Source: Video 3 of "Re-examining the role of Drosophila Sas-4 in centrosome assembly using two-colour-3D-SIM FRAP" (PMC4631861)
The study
The authors bleach fluorescent proteins at single centrosomes in living Drosophila syncytial embryos, which cycle rapidly between S- and M-phase without gap phases. They ask whether proteins of the pericentriolar material (PCM, the material around the centrioles) arrive from the cytosol together with the centriole protein Sas-4.

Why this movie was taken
It follows two proteins at one centrosome bleached during M-phase and on into the next S-phase. Left panel: GFP-Cnn (a PCM protein). Right panel: Sas-4-mCherry (centrioles), same field. Both are shown in greyscale. The embryo's mother lacked normal cnn and sas-4 function and carried the tagged versions. Spinning disk confocal; the paper's images are projections of 5 planes, 0.5 µm apart. The label and border colour give the phase (purple M-phase, orange S-phase). The printed clock runs from -30 s to 750 s over 27 frames, about 30 s apart; bleaching is at t = 0 s. No scale bar is visible.

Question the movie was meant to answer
After bleaching in M-phase, does each protein's signal return at the centrosome, and if so when and where?

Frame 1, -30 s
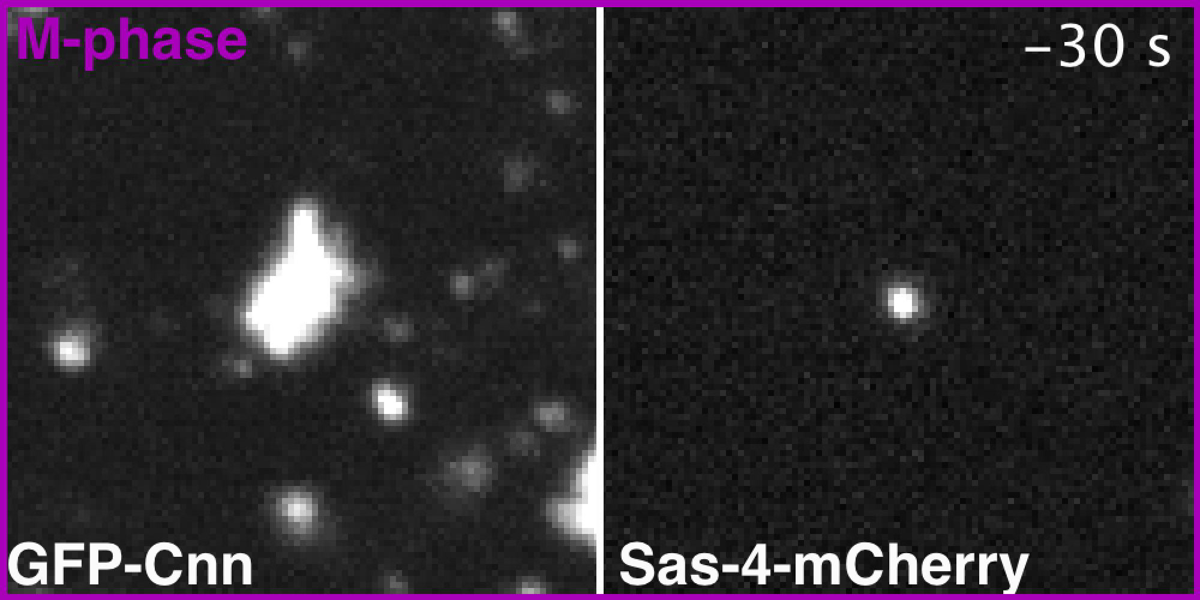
The centrosome here is in M-phase, with a large PCM built around a compact centriolar core. Sas-4 helps build centrioles, and its signal is a single small spot, probably an engaged mother-daughter pair too close together to resolve. Cnn forms a scaffold that holds other PCM proteins and helps organise spindle microtubules. It fills a much wider, irregular territory around that spot, with a pointed extension. Its signal is saturated, so its internal distribution cannot be read.

From other work in these embryos, Cnn is recruited around the mother centriole, assembles there under Polo kinase control and spreads outward, with microtubules helping to pull pieces from the edge. The smaller Cnn bodies in the surrounding cytoplasm have no detectable Sas-4, so they are probably shed scaffold fragments rather than centrosomes. A large Cnn mass at the field's edge is probably a neighbouring centrosome.

Bleaching will erase the existing fluorescence, so any later signal must come from unbleached molecules arriving. If Cnn and Sas-4 came in from the cytosol as one complex, they should return together, in the same place. If Sas-4 is instead built stably into centrioles, it should return only when new centrioles assemble, in the coming S-phase. Neither protein has been bleached yet, so this frame is the baseline.

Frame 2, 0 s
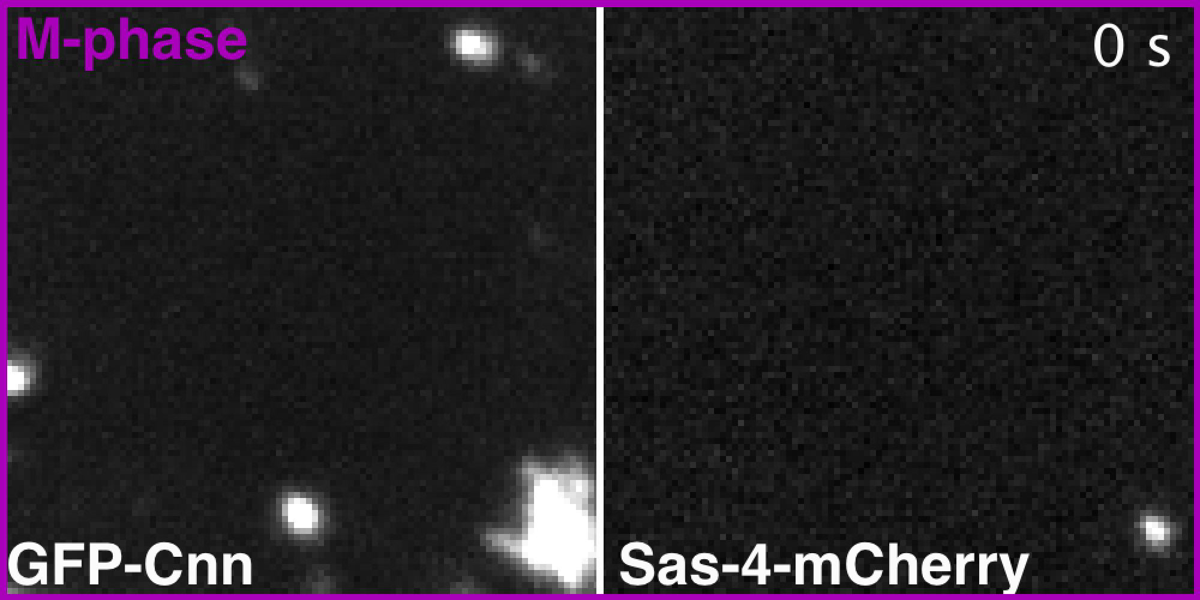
The centrosome has just lost its fluorescence to the bleach, and both Cnn and Sas-4 signals are gone together from its position. Its centrioles and scaffold are probably still there, since bleaching destroys fluorophores and usually leaves the structures in place; a real collapse of the PCM within one interval of M-phase is unlikely. The neighbouring centrosome supports this, because it keeps a large, ragged Cnn mass and a bright Sas-4 spot.

That spot lies within the neighbour's Cnn, confirming that the mass at the field's edge is a centrosome. More of it is now in view, but centrosome movement and a shift of the field cannot be told apart here. Cnn bodies near the target have also gone dark, while several farther out stay bright.

The syncytium's shared cytoplasm should still supply unbleached molecules of both proteins. Neither has visibly returned, so this is the zero point for recovery.

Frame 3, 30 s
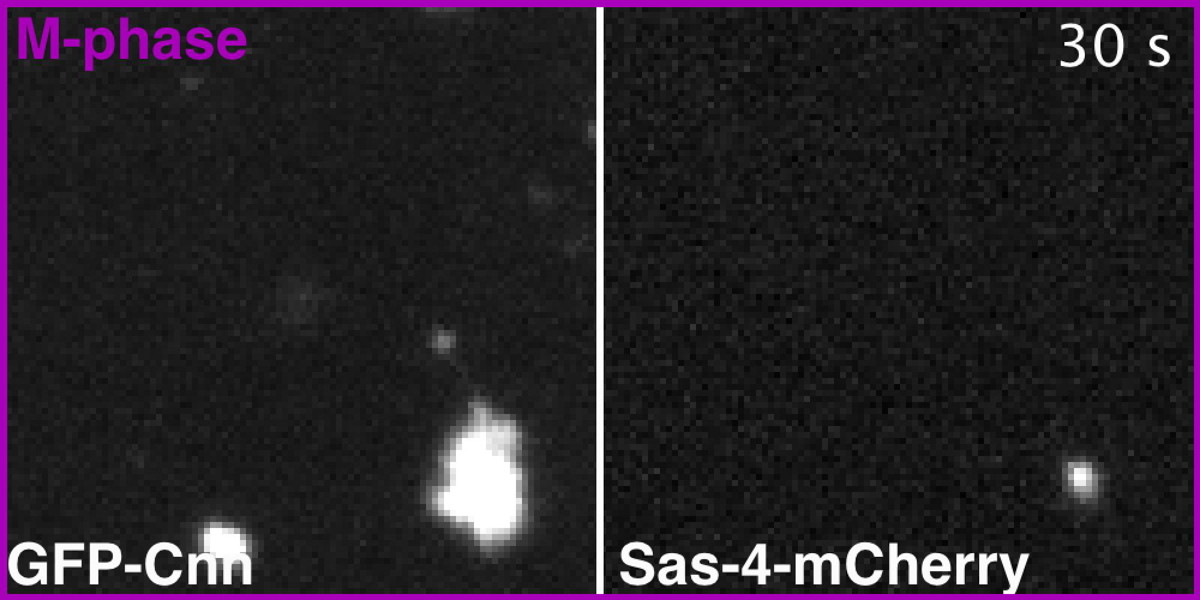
The bleached centrosome is probably starting to take up fresh Cnn. A faint, diffuse patch of Cnn has appeared near the middle of the field, where only background remained at 0 s, while Sas-4 shows no matching signal. If this holds, cytosolic Cnn is joining the mitotic PCM without a comparable return of Sas-4, which argues against the two arriving as one complex. The patch is barely above background, so later frames must confirm it; a weakly detected incoming Sas-4 pool also remains possible.

The neighbouring centrosome has moved fully into view, its Sas-4 spot travelling with its Cnn scaffold. A nearby Cnn body shifted in a different direction, so a shift of the field alone cannot explain the motion. The neighbour's PCM now tapers toward a small new Cnn particle, joined by a very faint strand. This fits a fragment being pulled off along microtubules, though the particle could instead have drifted into focus.

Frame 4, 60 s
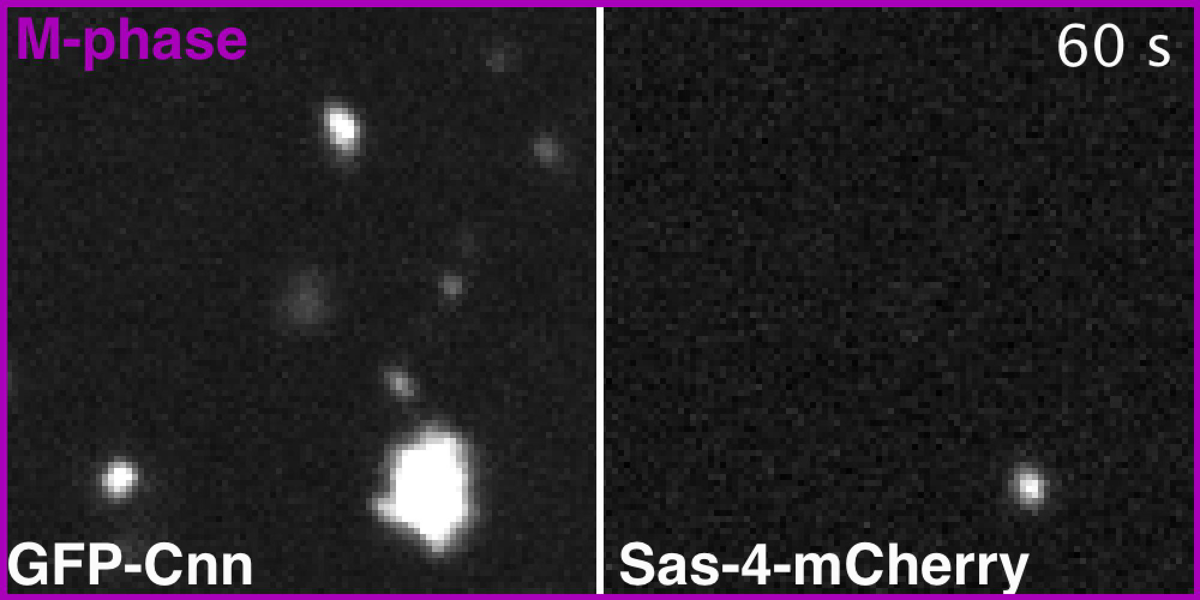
The bleached centrosome is still taking up Cnn during M-phase: the faint patch has brightened and become clearer in nearly the same place, which confirms the tentative recovery seen at 30 s. Unbleached Cnn is probably joining the PCM scaffold from the cytosol. The signal is strongest near the patch's middle and fades outward, as expected if Cnn assembles around the centrioles, but it is too dim and coarse to locate the entry site.

Sas-4 still shows no convincing spot there, although the neighbour's Sas-4 remains easy to detect. Cnn incorporation is therefore outpacing any Sas-4 return, further evidence against their arriving in equal amounts as one complex.

The neighbour's Sas-4 spot and scaffold have again moved together. A Cnn particle now lies closer to its scaffold, with another farther away. The neighbour may have shed a second fragment, or the original may have moved back, so outward pulling remains unproven.

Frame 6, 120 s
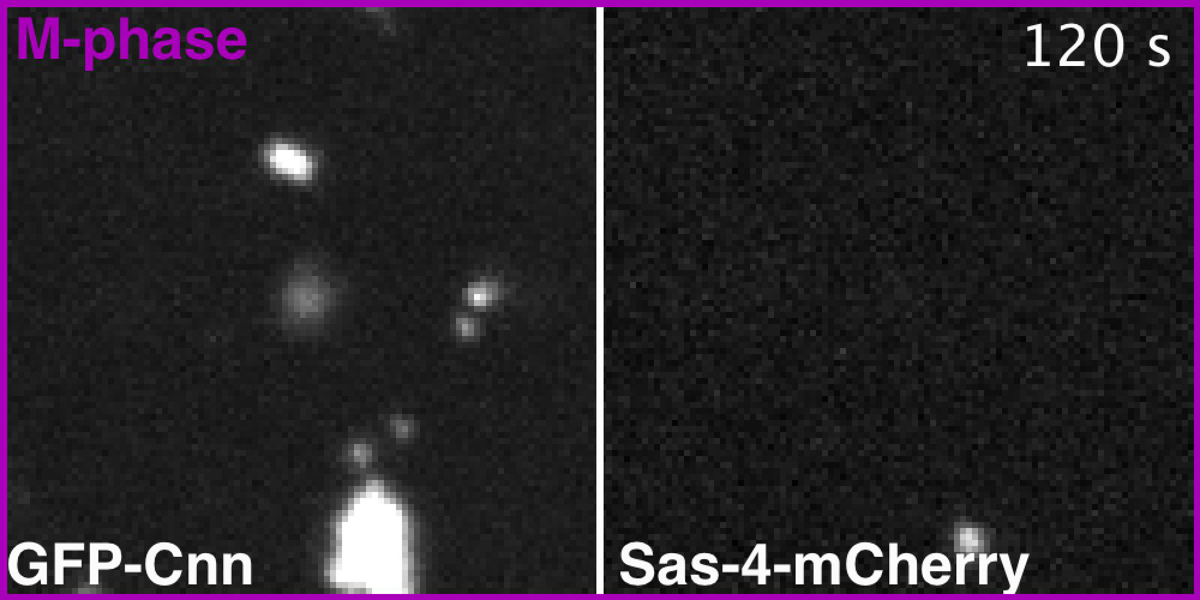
The bleached centrosome keeps adding Cnn in M-phase at a steady pace. Its Cnn cloud brightens in every frame and is brightest in the middle, but its width hardly changes from 60 to 120 s, so fresh Cnn is building up near the centre and has not yet visibly spread. This fits the first step of the inside-out assembly known from other work, in which Cnn joins near the mother centriole before spreading slowly outward (PMC3988887). The centre is still inferred, because these centrioles have no Sas-4 signal to mark them, and a thicker scaffold at the middle could give a similar profile.

Sas-4 has still not visibly returned after two minutes, so the mismatch with Cnn is widening. This fits Sas-4 being held stably in existing centrioles. The neighbour's Sas-4 spot looks somewhat dimmer, perhaps from focus or imaging, but remains detectable.

The neighbour's scaffold first bore a faint lobe, and two separate Cnn particles now lie beyond its tapered tip. Probably at least one broke off, although the lobe may have been the earlier particle drawing closer, so exchange in both directions remains possible.

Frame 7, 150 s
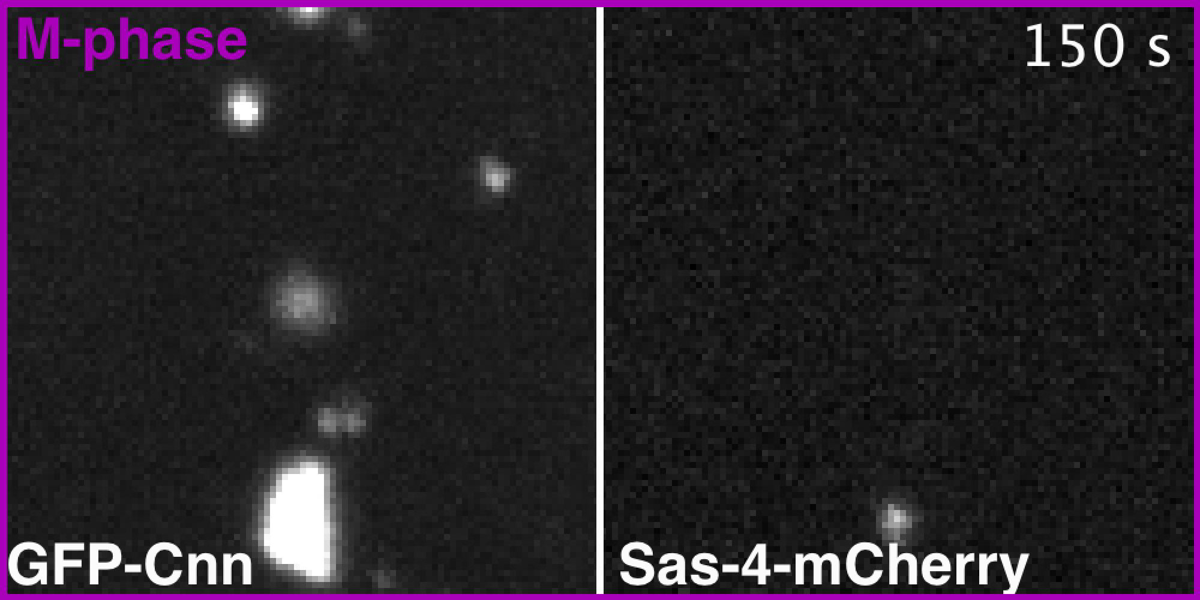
The bleached centrosome is still adding Cnn in M-phase at the same steady rate: each 30 s since the bleach has brought a similar gain, with no sign of saturation. The cloud remains brightest in the middle and is no wider than before, so entry from the cytosol near the centre explains it and outward spread is not yet visible. Sas-4 still shows no spot there, so the bleached centrioles have not visibly exchanged their Sas-4 in 150 s, while the neighbour's Sas-4 remains detectable, though dimmer than a minute earlier.

The neighbour has shifted around the bleached centrosome and come slightly closer, its Sas-4 spot and Cnn scaffold travelling together. The view stays centred on the bleached centrosome, so only this relative motion is certain; either centrosome could be moving, probably under microtubule or cytoplasmic forces.

The two Cnn particles near the neighbour's tip moved the same way but less far, and now sit almost side by side, still detached. They are thus not rigidly tied to the scaffold, whose tip has become blunter. This fits loose fragments in the cytoplasm, but does not show where they came from.

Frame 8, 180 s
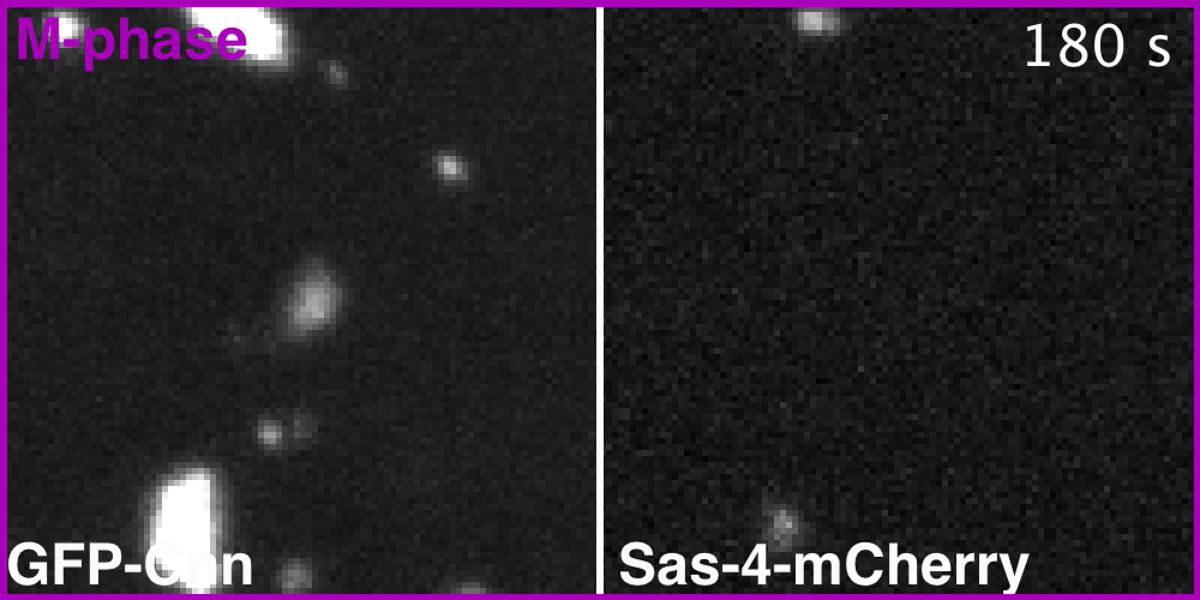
The bleached centrosome's Cnn scaffold is changing shape late in M-phase: its rounded cloud has become an oblique oval with a slightly brighter core. Microtubule pulling may be stretching the PCM, or the centrioles may be starting to separate, but with no visible Sas-4 at this centrosome neither can be confirmed. Total Cnn has risen again, so entry continues alongside the change in shape.

Sas-4 has still not returned after three minutes of M-phase. The unbleached neighbour now offers a comparison: its Sas-4 spot has dimmed to about half its brightness at 90 s and looks drawn out. Its centriole pair may be starting to move apart, although loss of focus could also dim and blur it. A second unbleached centrosome has come into view, with Sas-4 inside a saturated Cnn mass, so Sas-4 is still readily detected where it was not bleached.

Both unbleached centrosomes and several Cnn particles shifted to the same side relative to the bleached centrosome, by different amounts. The target may therefore be moving too, while cytoplasmic flow or spindle forces displace bodies unequally.

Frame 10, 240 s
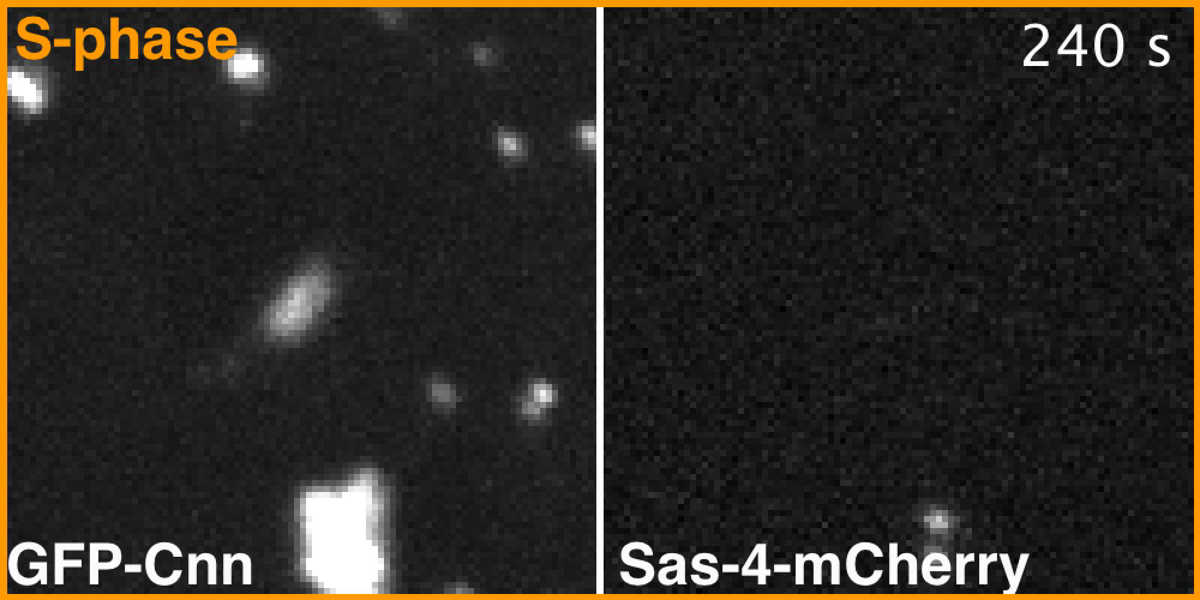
The bleached centrosome has passed from M-phase into S-phase, and its Cnn scaffold is now drawn out into a clear oblong. In these embryos mother and daughter centrioles separate at the end of mitosis (PMC4046630), so the two centrioles may be starting to move apart inside a shared PCM; microtubule pulling alone could also stretch it. Faint Cnn trails from one end, roughly along the long axis, probably scaffold material being pulled outward. Total Cnn has risen by roughly a third, mostly by 210 s, so fresh Cnn was still entering as M-phase ended and the lengthening is not just redistribution.

Sas-4 shows no convincing return: a weak hint at the Cnn centre at 210 s is about 5% of the pre-bleach brightness and is not held in one place at 240 s. The stable-centriole model predicts its return as new daughter centrioles assemble, but S-phase has only just begun.

The unbleached neighbour shows the centriole step directly. A second, fainter Sas-4 signal appears beside its spot at 210 s and is clearer at 240 s, both within one Cnn mass, so its centriole pair is probably separating at mitotic exit. This makes the same explanation more likely for the bleached centrosome's lengthening. The notch in the neighbour's Cnn edge does not lie between the two Sas-4 signals, so it is probably only PCM remodelling. Nearby Cnn particles have moved farther off, without clear evidence of fresh shedding.

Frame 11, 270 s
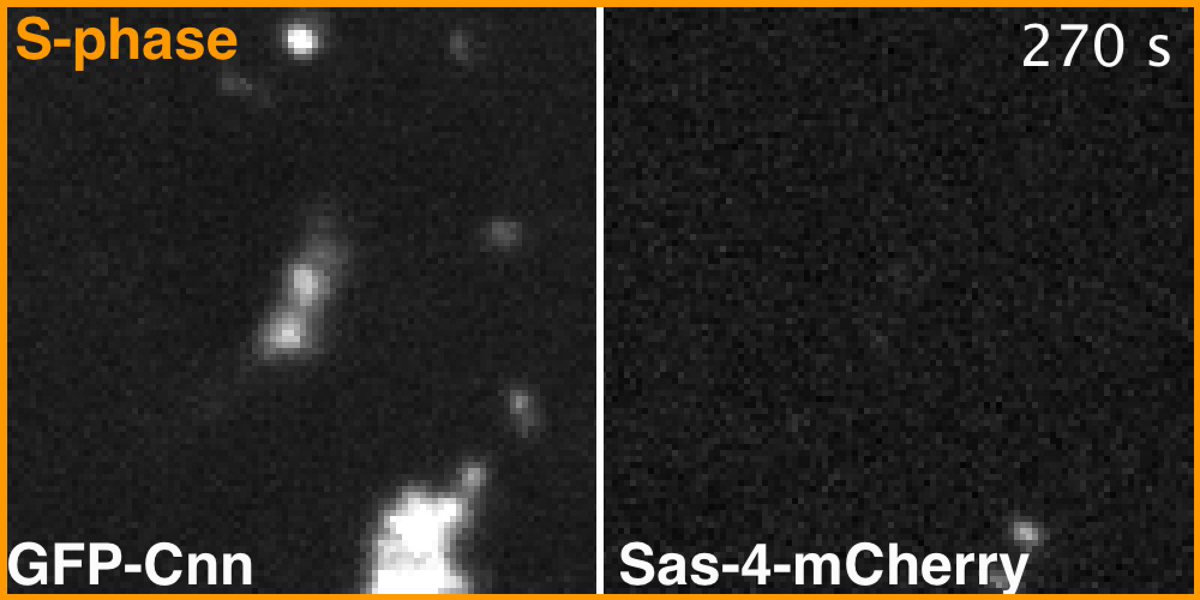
The bleached centrosome is splitting into two early in S-phase. Its oblong Cnn scaffold has resolved into two peaks of similar brightness, still joined by weaker Cnn. The unbleached neighbour does the same at the same time: it now has two clearly separate Sas-4 spots, about as far apart as the two Cnn peaks here. This parallel strongly suggests that the bleached centriole pair has also disengaged and each centriole now organises its own PCM, probably as microtubule motors move them apart. The two peaks could reflect fresh Cnn entering around both centrioles, division of the shared scaffold, or both; a scaffold merely torn in two is now unlikely. Faint Cnn trails outward from both ends of the pair, probably material being drawn off.

Sas-4 shows no convincing spot at either bleached peak; the hints there are too close to noise to count. Centriole separation has therefore not been accompanied by clear Sas-4 return, whereas both of the neighbour's centrioles, never bleached, carry it. That fits each old centriole keeping the Sas-4 it already had.

The neighbour's notched edge has become one projection with a Cnn bead at its tip, which may be a fragment leaving or an earlier particle making contact.

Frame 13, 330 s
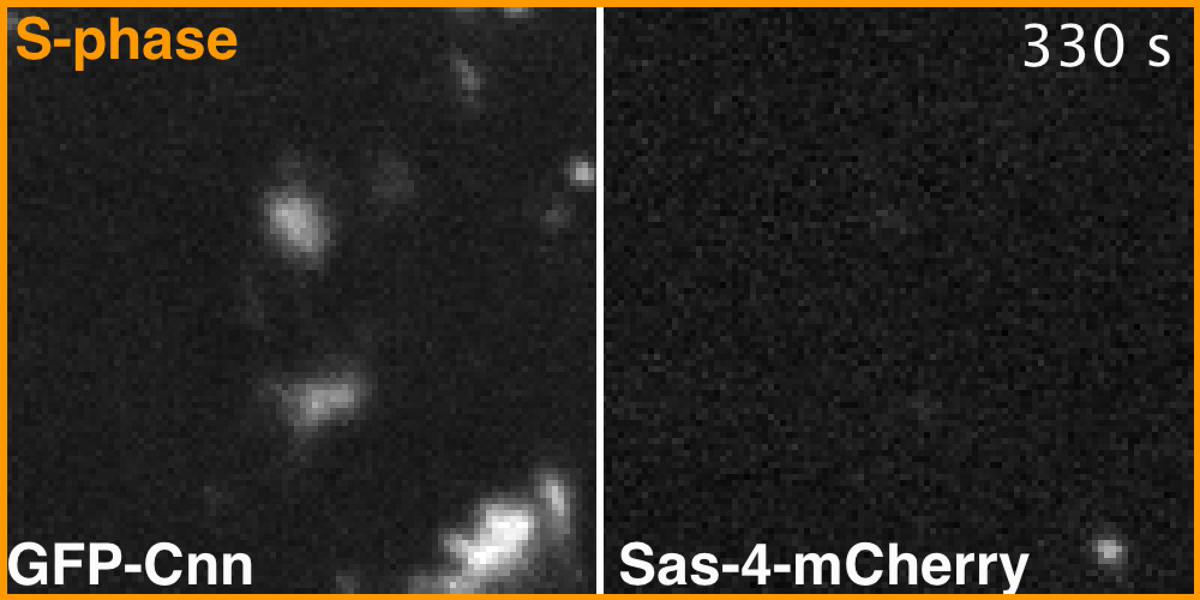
The bleached centrosome has completed its split early in S-phase: the Cnn bridge had thinned to a faint trace by 300 s and is essentially gone now, and the two bodies moved apart faster in the second half of the minute, ending roughly three times as far apart as at 270 s. Microtubule motors are probably driving them, each carrying its own PCM.

Sas-4 may now be starting to return. A very faint signal lies within each Cnn body, and this coincidence at both is more persuasive than the isolated hints at 270 s, though it is still only a few percent of the pre-bleach brightness. If it holds, it fits Sas-4 being built into a new daughter centriole beside each separated centriole, and strengthens the case that the Cnn peaks marked centrioles.

Both Cnn peaks have become dimmer and the scaffolds more ragged, while the total Cnn around each has changed little since 300 s. Spreading of the scaffold therefore explains the dimming better than a large post-mitotic loss, though focus may contribute. The trail beside one scaffold is now a separate faint patch, probably a shed fragment; because it is fluorescent, it probably contains Cnn added after bleaching. The neighbour's bead has also separated from the main scaffold.

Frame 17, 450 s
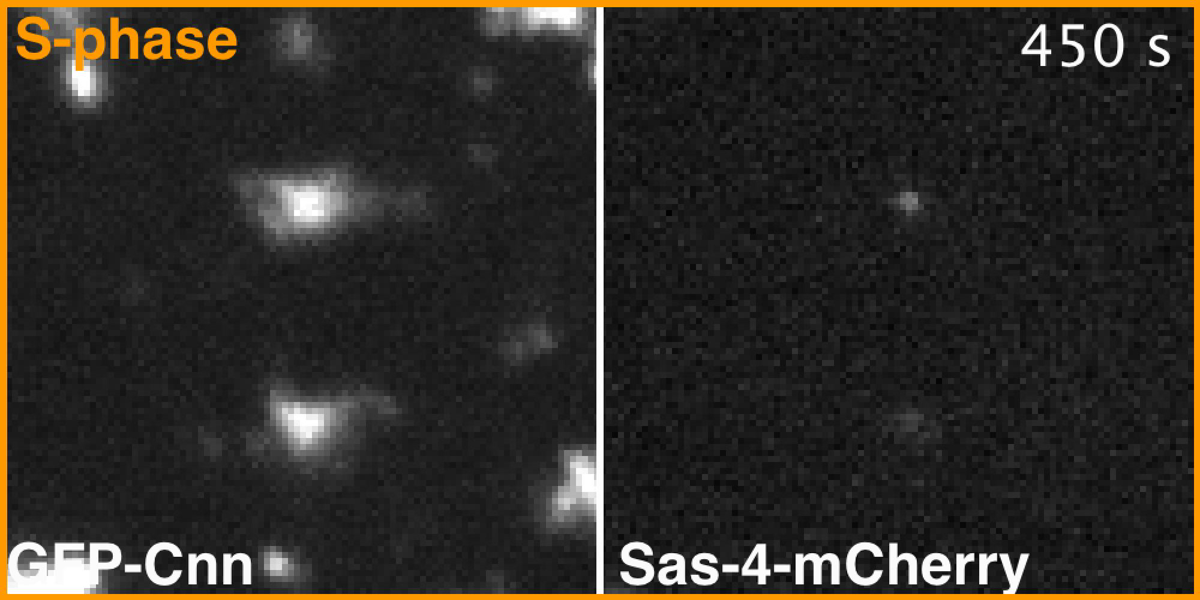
Sas-4 is now convincingly returning to the centrosomes in S-phase. By 360 s the faint hints at 330 s have become a small spot at each separated body, recurring from frame to frame and lying close to the peak of its Cnn, which confirms that both peaks mark centrioles. The spots brighten overall but stay far dimmer than the unbleached neighbour's did, as expected if Sas-4 is incorporated only into newly forming daughters while the bleached mothers keep their old protein, though mother and daughter are not resolved here. One spot is weaker at the end, perhaps from focus.

Cnn keeps accumulating: both scaffolds develop brighter cores, so the dimming at 330 s was temporary. One scaffold also extended a long, beaded trail by 390 s; by 420 s a separate patch lay beyond its tip and then moved farther away. This is the clearest sign yet of post-bleach Cnn spreading outward and being shed, probably along microtubules. The two centrosomes are still separating, but more slowly.

